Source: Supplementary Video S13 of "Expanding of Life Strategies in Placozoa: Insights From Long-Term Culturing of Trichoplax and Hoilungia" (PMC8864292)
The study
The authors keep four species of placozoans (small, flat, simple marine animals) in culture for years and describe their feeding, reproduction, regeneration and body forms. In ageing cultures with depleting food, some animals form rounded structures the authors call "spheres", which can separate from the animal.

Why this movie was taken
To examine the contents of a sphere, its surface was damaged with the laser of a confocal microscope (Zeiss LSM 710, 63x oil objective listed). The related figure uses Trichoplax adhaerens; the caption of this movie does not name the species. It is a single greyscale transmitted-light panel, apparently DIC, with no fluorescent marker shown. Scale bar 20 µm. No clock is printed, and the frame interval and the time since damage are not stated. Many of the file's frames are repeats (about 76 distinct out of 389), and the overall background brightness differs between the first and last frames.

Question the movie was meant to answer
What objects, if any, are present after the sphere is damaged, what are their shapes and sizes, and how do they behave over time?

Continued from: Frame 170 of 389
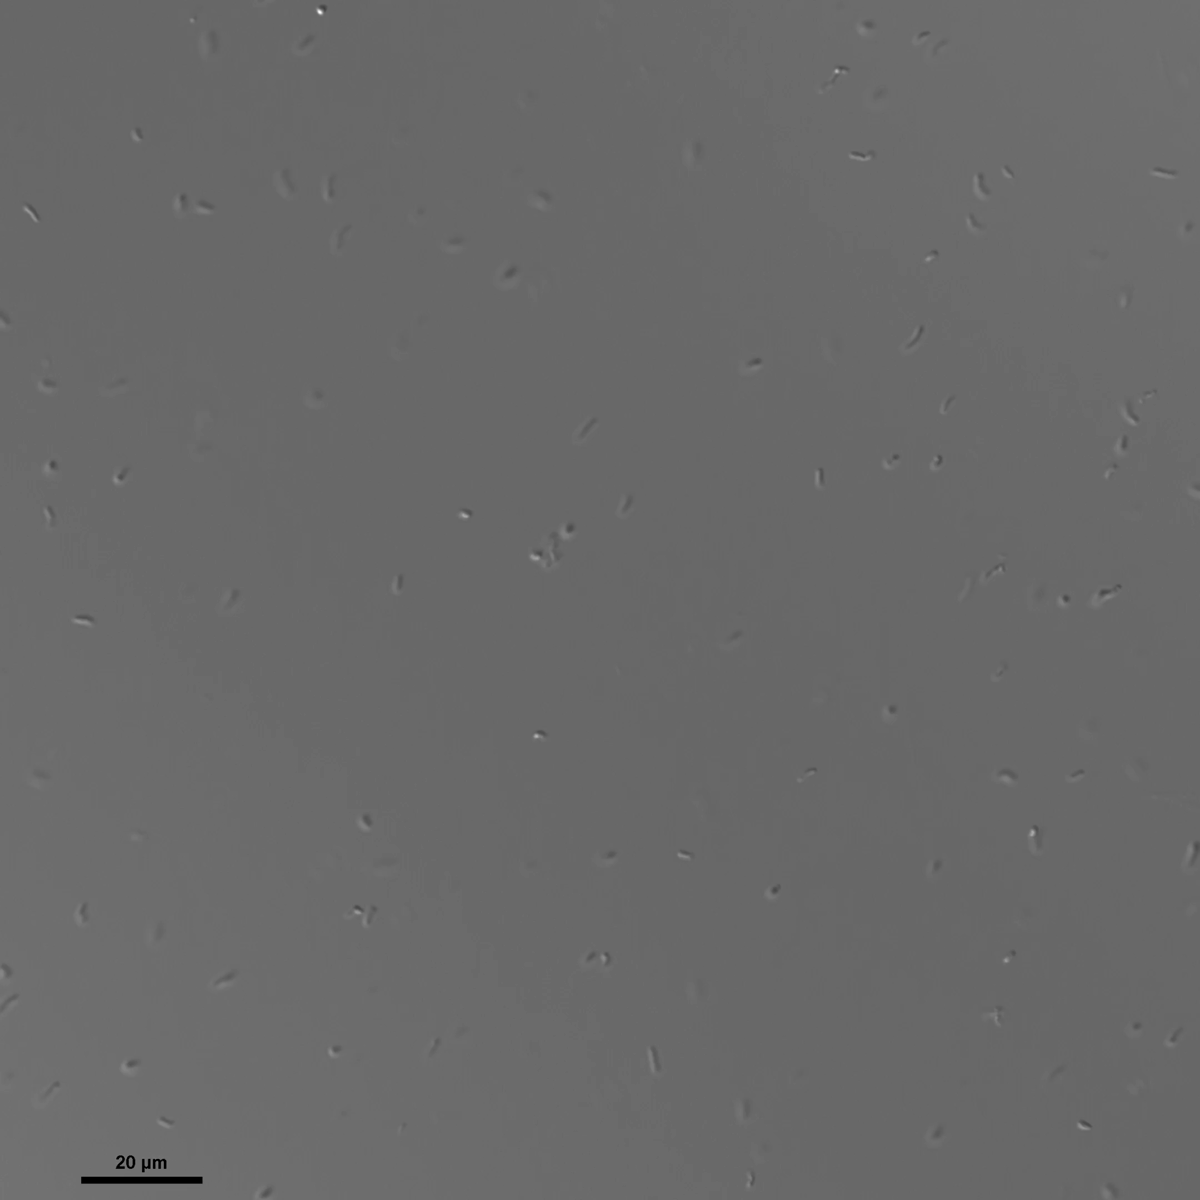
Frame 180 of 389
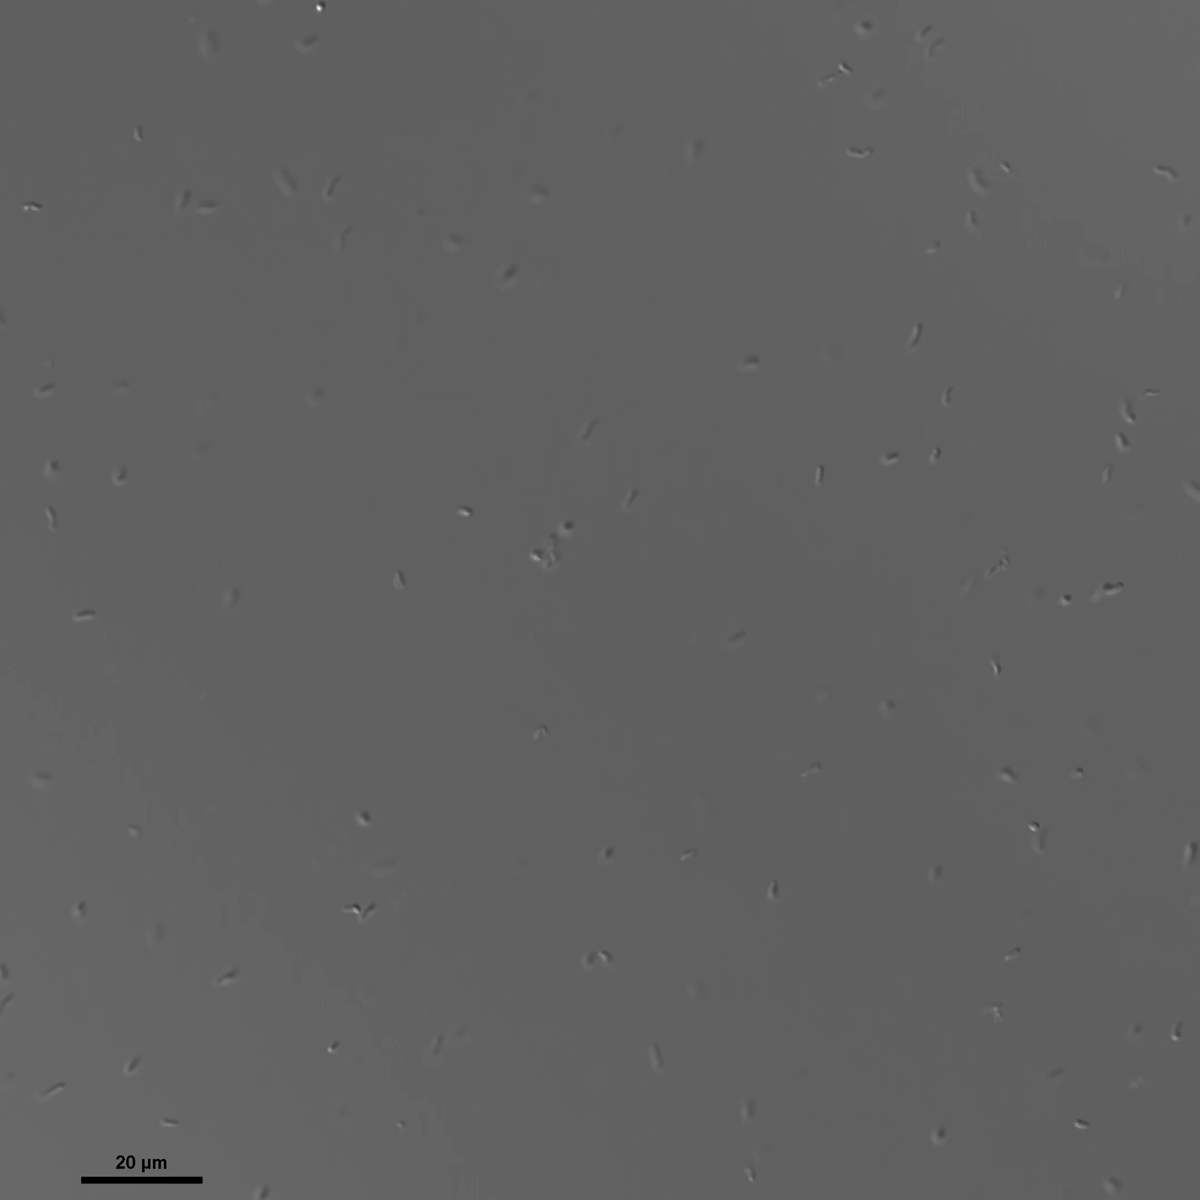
The short rods remain a passive suspension over one short step. Most sharp ones shift only about 0.3–1 µm, with a shared bias, while many blurred ones barely move. The weak layered flow therefore persists, and none of the short rods makes a directed run; the earlier swimmer still rests within about 1 µm. A faint thread near one rod is new to this image, so the quick, thin bodies have not gone.

Reorientation dominates. At least two dot-like bodies lengthen into rods and another rod shortens toward a dot, while a faint blurred body sharpens as it turns into the focal plane.

A rod that looked straight now shows a kink near its middle. It may be two joined cells flexing, or a curved cell rolling to show its bend, so it is not evidence of division. One clump spreads its arms into a wide, flattened Y with no member seen leaving, the arched pair stays together, and the central cluster scarcely changes. The clumps thus continue to behave as loosely hinged, adhering cells. No division or release of a cell is visible.

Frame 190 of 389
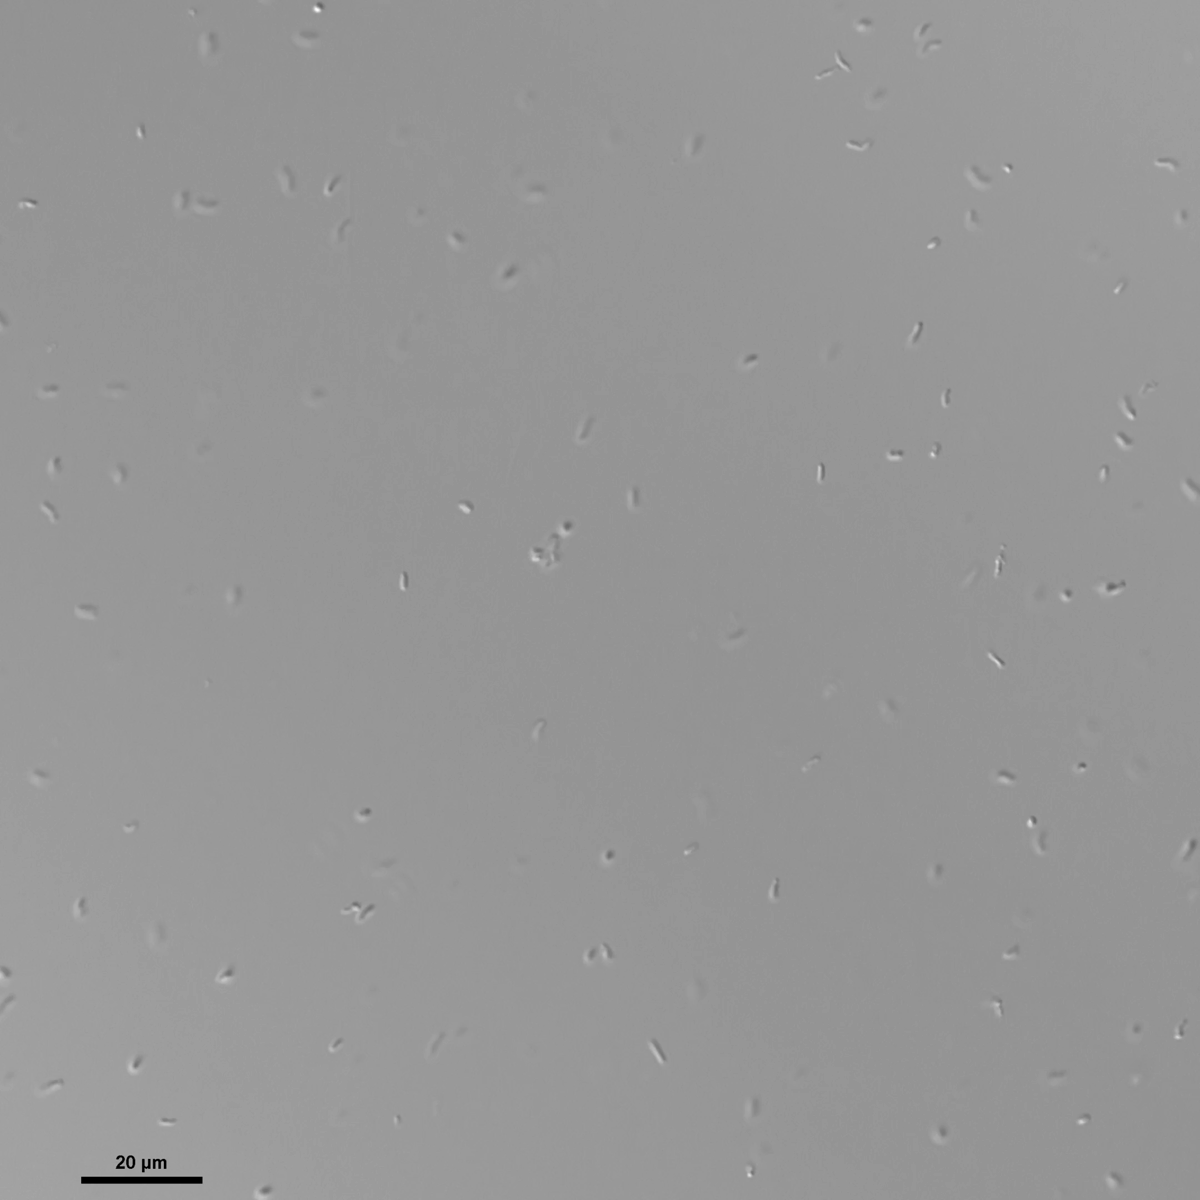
The short rods stay passive over this short step: most sharp ones shift about 0.3–1 µm with the usual shared bias, many blurred ones hardly move, and none makes a directed run. The earlier swimmer is almost motionless, shifting about 0.3 µm, less than many free rods, so it may be lightly attached while it rests. Brownian rotation again dominates, with a dot-like body lengthening into a short rod while another rod tips toward a dot.

A rod that was kinked in the previous image now looks straight and single, about 3–4 µm long. That favours a curved or flexing body rolling as it tumbles, and weakens the idea that such a kink marks a division site.

The flattened Y-shaped clump now appears as a bent piece beside a straight rod, with a narrow gap between them. These are two rods that were apart at the start and came together by approach, so a parting here would undo a loose contact, not complete a division. The arched pair and central cluster hold together. No division is visible; the brighter background is illumination, so newly visible faint bodies need not be new arrivals, though the faint threads are again in new places.

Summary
Placozoans in ageing, food-poor cultures round off spheres, and the laser opened one to expose its contents. The field contains no recognisable sphere wall or animal cell, only dozens of separate bacteria-like rods, a few clumps and faint threads, at several depths. Most rods are moved by the water. They jiggle and tumble, so dots become rods and rods become dots, as expected of Brownian motion. A new image appears only every ten frames, so stillness such as frames 1 to 2 is repetition.

A weak drift is present from the first step and continues to the end, about 0.4 µm per distinct image for sharp rods. By frame 190 many sharp rods have moved roughly 6–11 µm, one small clump about 17 µm and the central cluster about 5 µm, after which that cluster almost stops. Some very blurred bodies move more than twice as fast, and others neither move nor turn and are probably stuck to a surface. At least one cell swims (frames 60–140 and 230–290), and quick, thin threads appear throughout. I saw no clear division. No real times can be given.

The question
Partly answered. Objects are clearly present: mostly rods about 2–5 µm long and 1 µm wide, plus bent pairs, small clumps and threads of about 6–14 µm. Most drift, jiggle and tumble passively (compare frames 1, 40, 120 and 190), but a minority move actively. Their size and shape fit bacteria, and the swimmer is alive; transmitted light cannot identify any of them or show whether the passive rods live. The known symbionts of Trichoplax H2 are at most about 1.2 µm long (PMC6784892), so most of these rods are probably not those.

The movie does not establish that they came from inside the sphere. Neither the breach nor an outflow is shown, and another movie of the study (Video 14) shows similar small rods in the water around an intact sphere. Many round outlines are tilted rods, so they do not show a separate coccus type.

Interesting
1. One cell swims. From about frame 60 it runs 7–8 µm between successive images along its own axis, reversing direction, while passive rods typically move 0.5 µm. It rests within about 2 µm from frames 150 to 229, then runs 7–12 µm per image and reverses again. Back-and-forth runs are often recorded in marine bacteria (PMC12173485). Confidence is high. Faster timed imaging would give its speed.

2. Most faint threads last one image. They vanish while nearby rods move under 1 µm, too fast for most passive filaments to leave focus. They are probably fast-swimming cells, perhaps smeared by their own motion, with moderate confidence; long filamentous bacteria or shed cilia are less likely. Short exposures and flagellar, DNA and tubulin labels would distinguish them.

3. Contacts differ. The early V-shaped pair lay at two depths and drifted to about 7 µm apart by frame 255. Two rods parted by frame 120, met again by frame 150 and later loosened. Another pair met end to end by about frame 90 and stayed hinged together to the end, so adhesion occurs without visible division. Timed z-stacks with membrane and DNA stains would test this.

